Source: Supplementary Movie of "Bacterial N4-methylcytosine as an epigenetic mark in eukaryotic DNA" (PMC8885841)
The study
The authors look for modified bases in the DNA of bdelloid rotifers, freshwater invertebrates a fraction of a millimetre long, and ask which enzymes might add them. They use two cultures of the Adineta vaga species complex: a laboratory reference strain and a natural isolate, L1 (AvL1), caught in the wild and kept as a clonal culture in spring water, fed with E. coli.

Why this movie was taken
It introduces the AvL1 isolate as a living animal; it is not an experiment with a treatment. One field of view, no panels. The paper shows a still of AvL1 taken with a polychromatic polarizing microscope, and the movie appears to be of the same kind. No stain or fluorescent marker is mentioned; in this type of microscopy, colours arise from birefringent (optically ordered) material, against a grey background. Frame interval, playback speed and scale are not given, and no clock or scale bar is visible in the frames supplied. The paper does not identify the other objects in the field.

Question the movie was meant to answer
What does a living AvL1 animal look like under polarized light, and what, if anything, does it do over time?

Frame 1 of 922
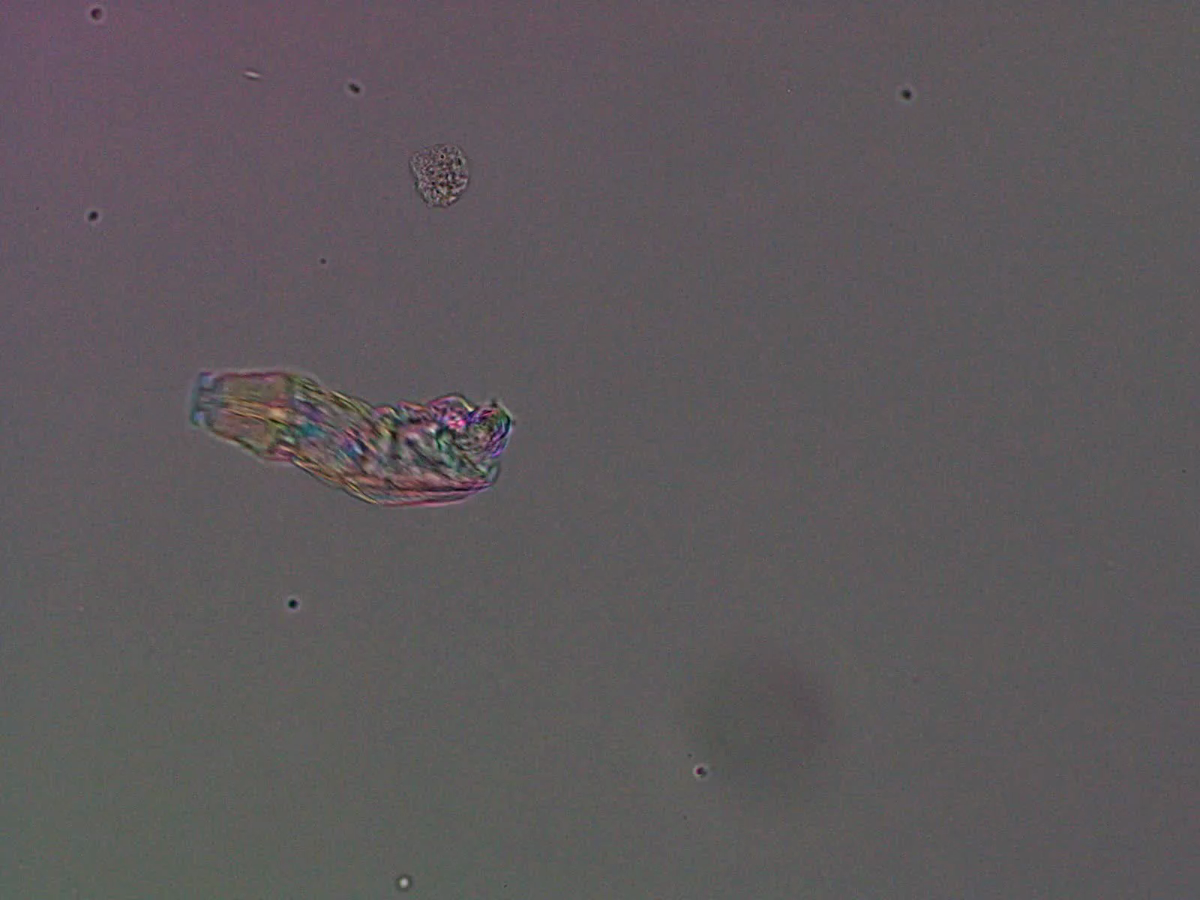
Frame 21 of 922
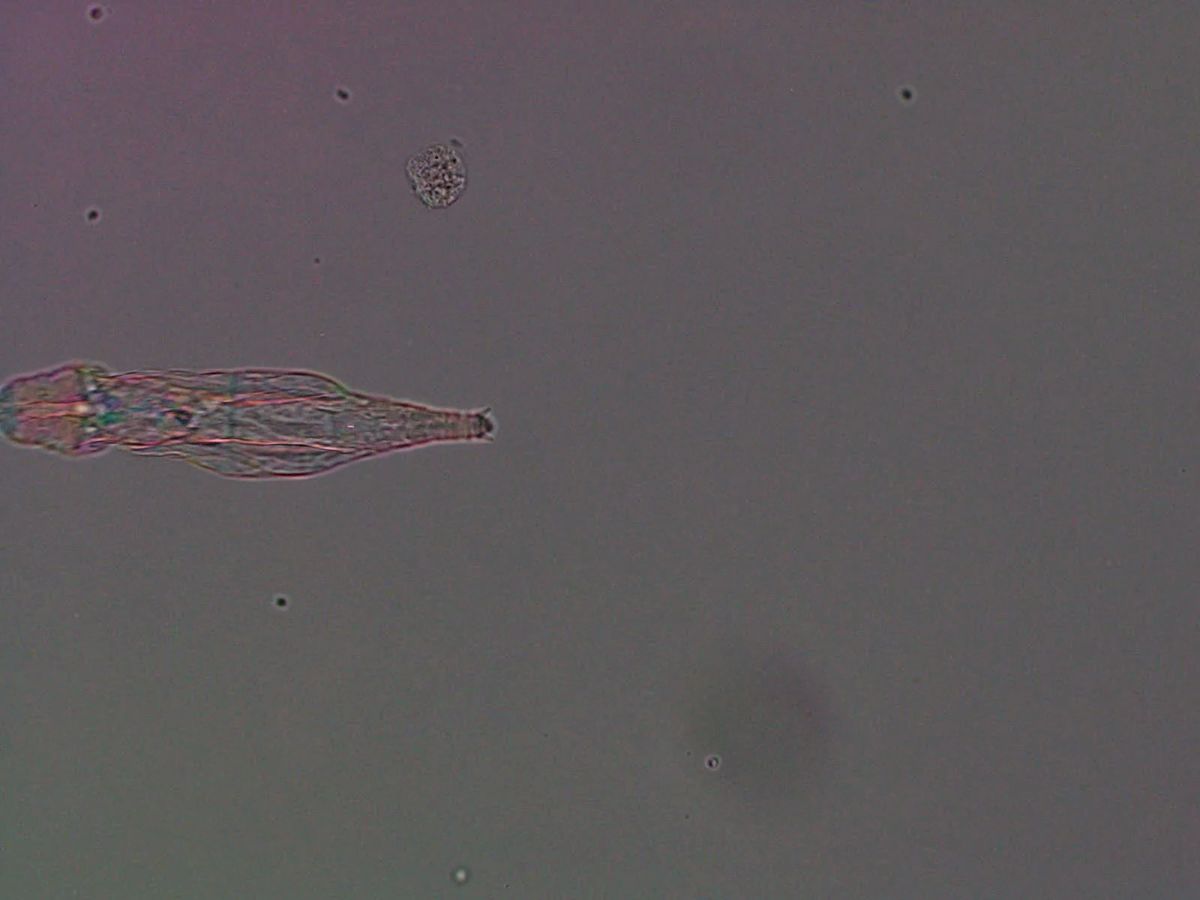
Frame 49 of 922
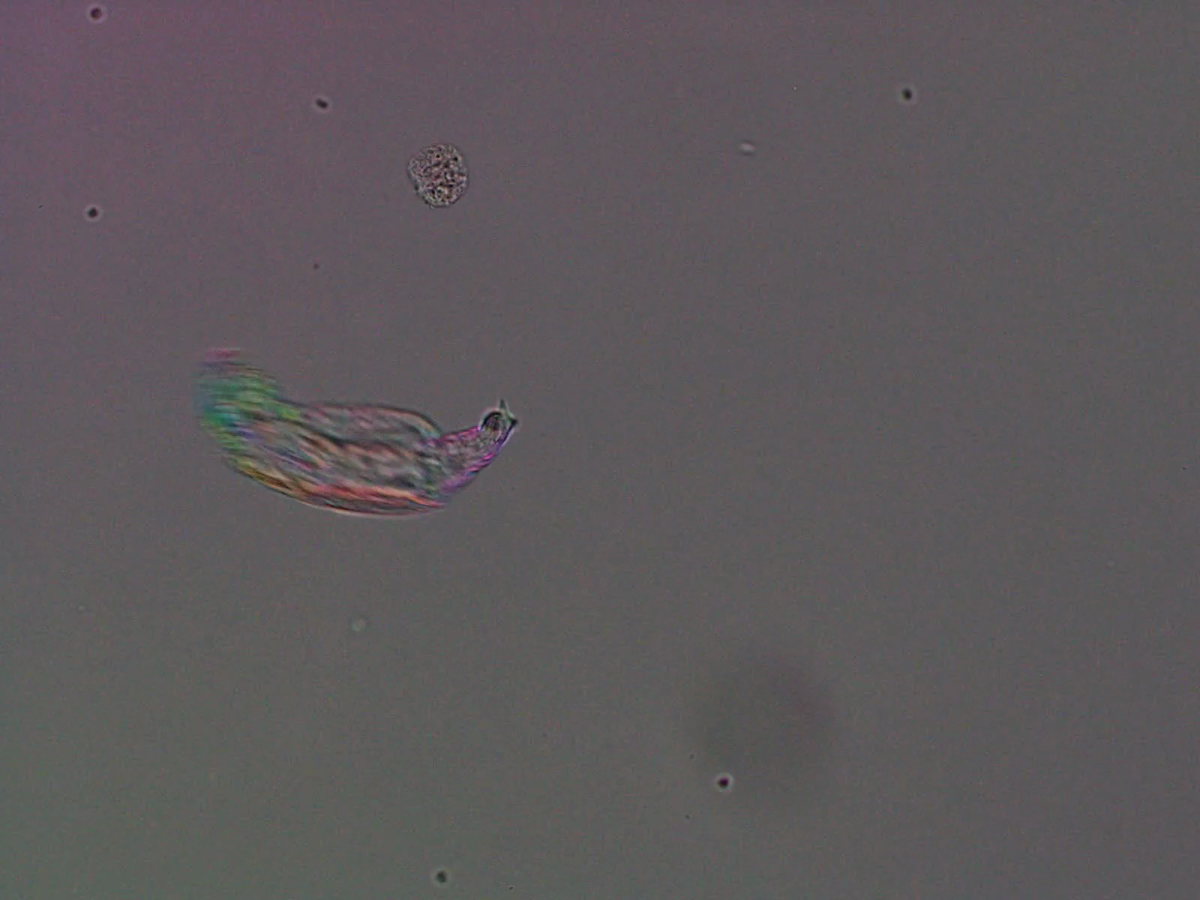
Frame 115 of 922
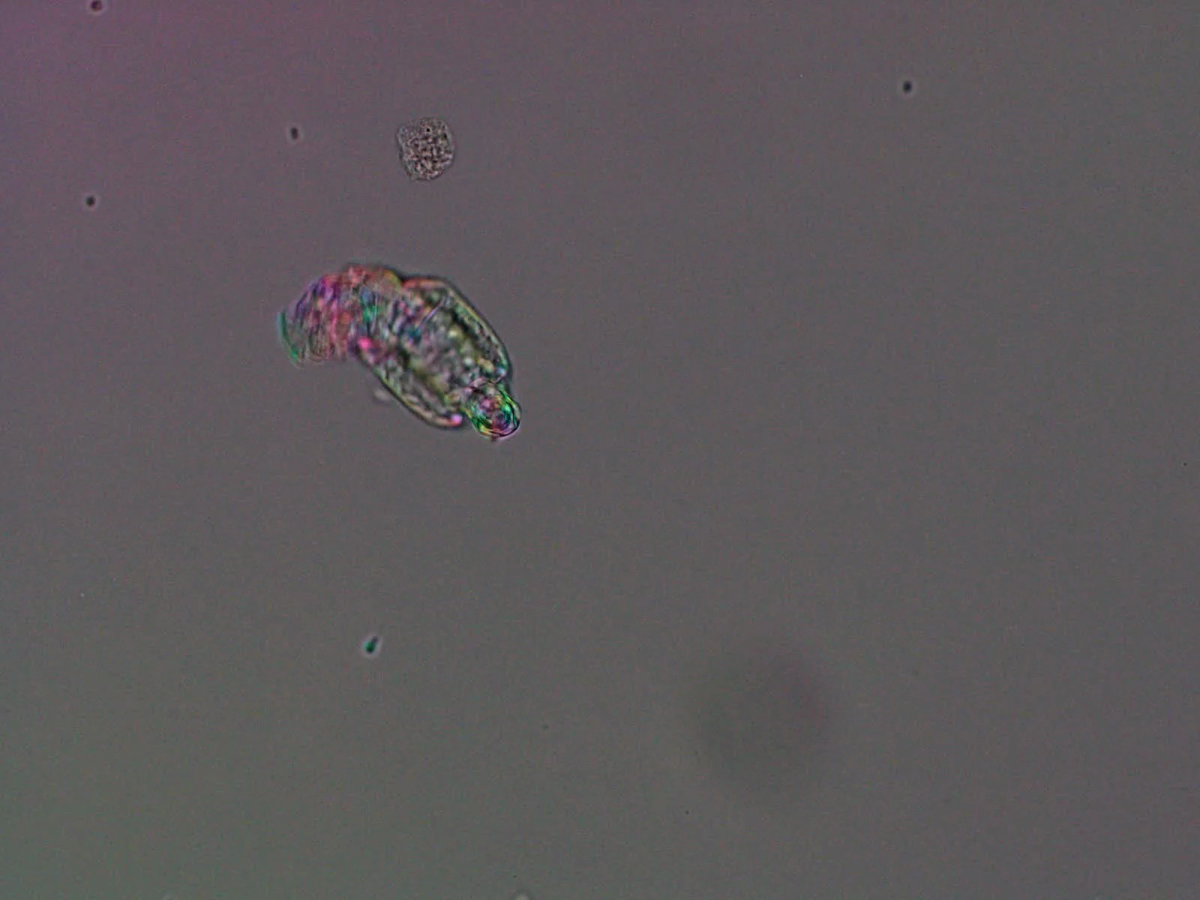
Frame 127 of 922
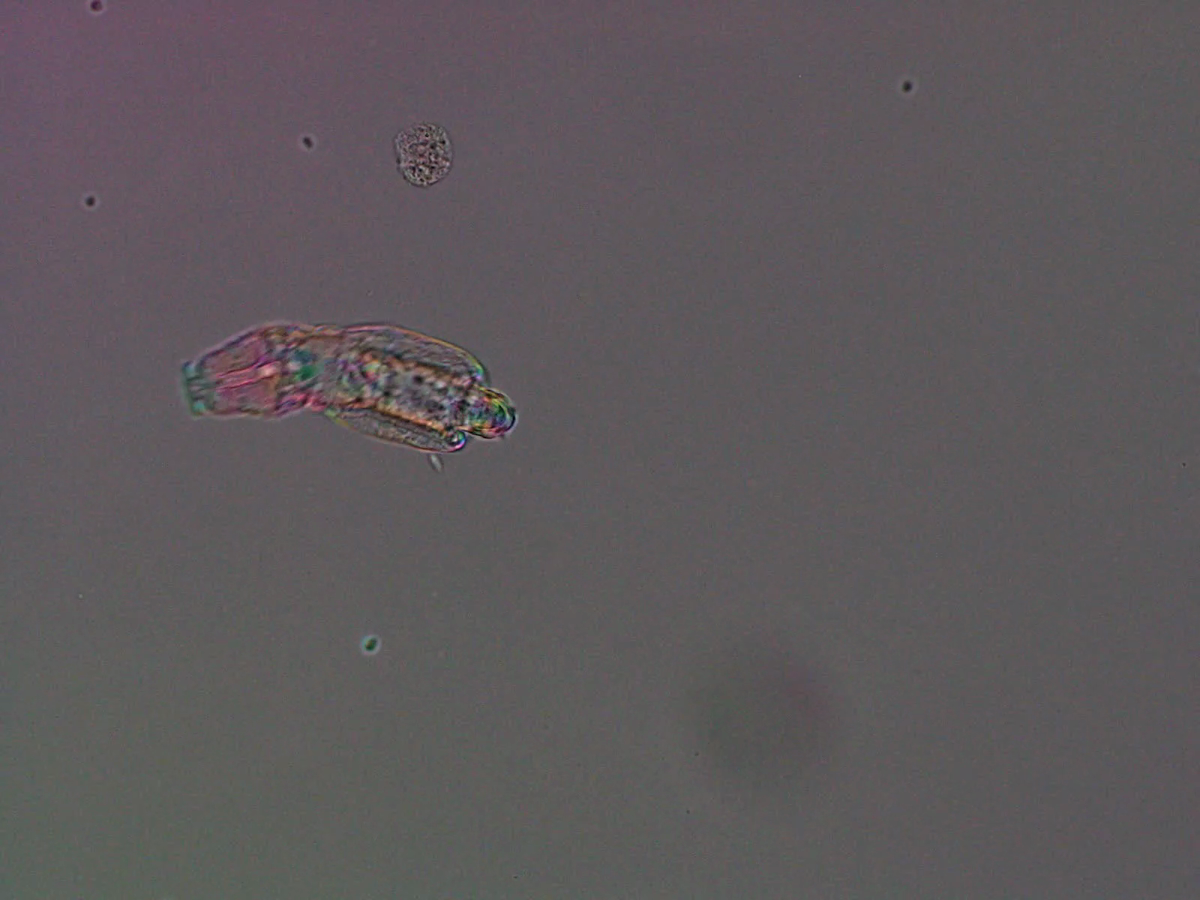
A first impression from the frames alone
The toe hold stays put while the body swings through more than a full turn. Seen: across thirteen reaches, the foot tip stays within a few percent of full body length of one spot (for example frames 21, 105, 210, 341, 630, 787, 840). When headings are added up following each fold, the body ranges over more than one full circle. Inference: a rigid glue joint would twist the foot, so the hold may swivel, the foot segments may rotate inside one another, the toes may briefly release and re-stick in place, or the animal may roll out of the plane. Reversals of turn sense would also limit accumulated twist. Adhesive foot glands are known in bdelloids; a swivelling hold is my guess.

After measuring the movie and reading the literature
Rotifer keeps one foothold through over one turn
In one film of one animal, a tiny freshwater rotifer kept its foot at one spot through 13 of 13 stretches while its body swung through about one and a third turns and partly back, a behaviour already measured in a sister species.

The test that would decide how the foot accommodates turning, following single toes through a whole fold, cannot be made in this movie, and a substitute came out undecided. What follows is firm only for the hold and the turning, in one animal.

In 13 of 13 extended holds between frame 1 and frame 873, the far end of the toes lies within 4.7 px of one point, 0.8% of a 600-630 px extended body, after correcting about 8 px of field drift. A second landmark, the middle of two toe blobs, could be resolved in 10 holds and scatters more, 8 px rms, mostly by leaning toward the body. Around this point the animal extends, snaps back, folds, takes a new heading and extends again. Three measures of heading range over 479, 484 and 492 degrees. Only one run of turns, frames 551 to 787, exceeds a circle in one sense; reversals leave a net of 110 to 149 degrees. When the animal lets go, at 873 to 875, the measure shows it at once.

The spurs, judged by eye, turn with the foot, so the turn is taken up beyond them or at the surface; that is inference. Body roll is unlikely. In five of ten resolved holds the toes keep one orientation while heading changes by about 93 degrees, which would suit planted toes. But eight holds favour toes turning with the body, all ten tie, and allowing for choice of subset neither model stands out. The one pair of holds a full turn apart shows different toe arrangements, and the toes are hidden in the two largest turns, so a quick re-stick in place is not excluded. The first reader's swivel stays a guess.

The paper uses the movie only to introduce the isolate; Fig. 1g is a still, and the file description calls the animal 'feeding'. The supplements gave no match; the Reporting Summary was not readable as text. The closest work, PMC11245788, measured the same behaviour in Adineta ricciae: toes fixed to a spot, rotation while folded, and one individual that ended almost 400 degrees from its start after turning more than 180 degrees the other way. What is left as new is a second species, from one animal, with a longer series of reaches on one foothold. The finding is real and largely expected; the toe mechanics remain open and need higher magnification.

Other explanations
1) Brief release and re-stick in place. For: toes hidden around frames 561-591 and 641-661, the two largest turns. In the only comparison a full turn apart (frames 99 and 787; n=1) the toe blobs are arranged differently (pair axis 79 vs 139 deg). Against: no lift-off seen whenever the tip is visible; the spot is regained within 0.8% of body length in 13 of 13 holds. Every second file frame was decoded, so a very quick release could be missed. Not excluded.
2) Toes planted in fixed orientation, tissue above twists. For: in 5 of 10 resolved holds the toe-pair axis stays at 131-146 deg while heading spans about 93 deg. Against: over 10 of 10 holds the axis is not significantly aligned (R=0.45, p=0.13), the five were chosen afterwards (p=0.043 for some five that aligned), and equally well-aligned fives exist for the opposite, body-fixed model (p=0.01). Fits over ten holds tie, 3.04 against 2.91 px. Not shown.
3) Toes turn with the foot and swivel or slip at the contact. For: one body-aligned subset, as above. Against: over ten holds the body-fixed axis is no better than chance (R=0.27, p=0.46). Not shown.
4) Body roll cancels the turning. Against: both spurs reappear either side of the foot at each re-extension, by eye, with no systematic roll. Roll was not tracked numerically. About 5%.
5) Artefact (drift, unwrapping, splice): under 2%.

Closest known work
PMC11245788 (opened): Adineta ricciae, 31 individuals in the main analysis. Same: toes attached to a specific spot for most or all of a feeding session; alternating telescoping and bending; rotation mainly during bending with the foot retracted, in either sense. Individual 19 first turned more than 180 deg anticlockwise and ended almost 400 deg clockwise of its start, so rotation beyond a full turn is already in print. Differs: sister species, short sequences (54 frames), individual 19 rarely telescoped; toe and spur orientation are not treated in the passages read. What is left as new: one animal of A. vaga L1, with 13 long reaches on one foothold and about 479 deg of excursion. PMC11876980 (opened): describes spurs and three stubby toes in another Adineta; taxonomy only. PMC6410801 and PMC4016567 (not opened, abstracts): flatworm temporary adhesion, no rotation.

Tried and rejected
Raw tip positions suggested an 8 px re-placement between frames 35 and 159; debris tracking showed field drift. The blurred dust shadow could not be tracked reliably as an optical control. One debris spot was too faint early and late and another wandered up to 5 px, so the last correction uses the spot at (906, 86) alone. Lab-fixed against body-fixed toes: a five-hold subset favoured planted toes (0.75 vs 1.44 px), eight holds favoured turning toes (2.15 vs 1.66 px), all ten tied (3.04 vs 2.91 px). Testing for subset choice removed the case for either. I therefore lowered the probability of the planted-toe reading from 0.25 to 0.15.

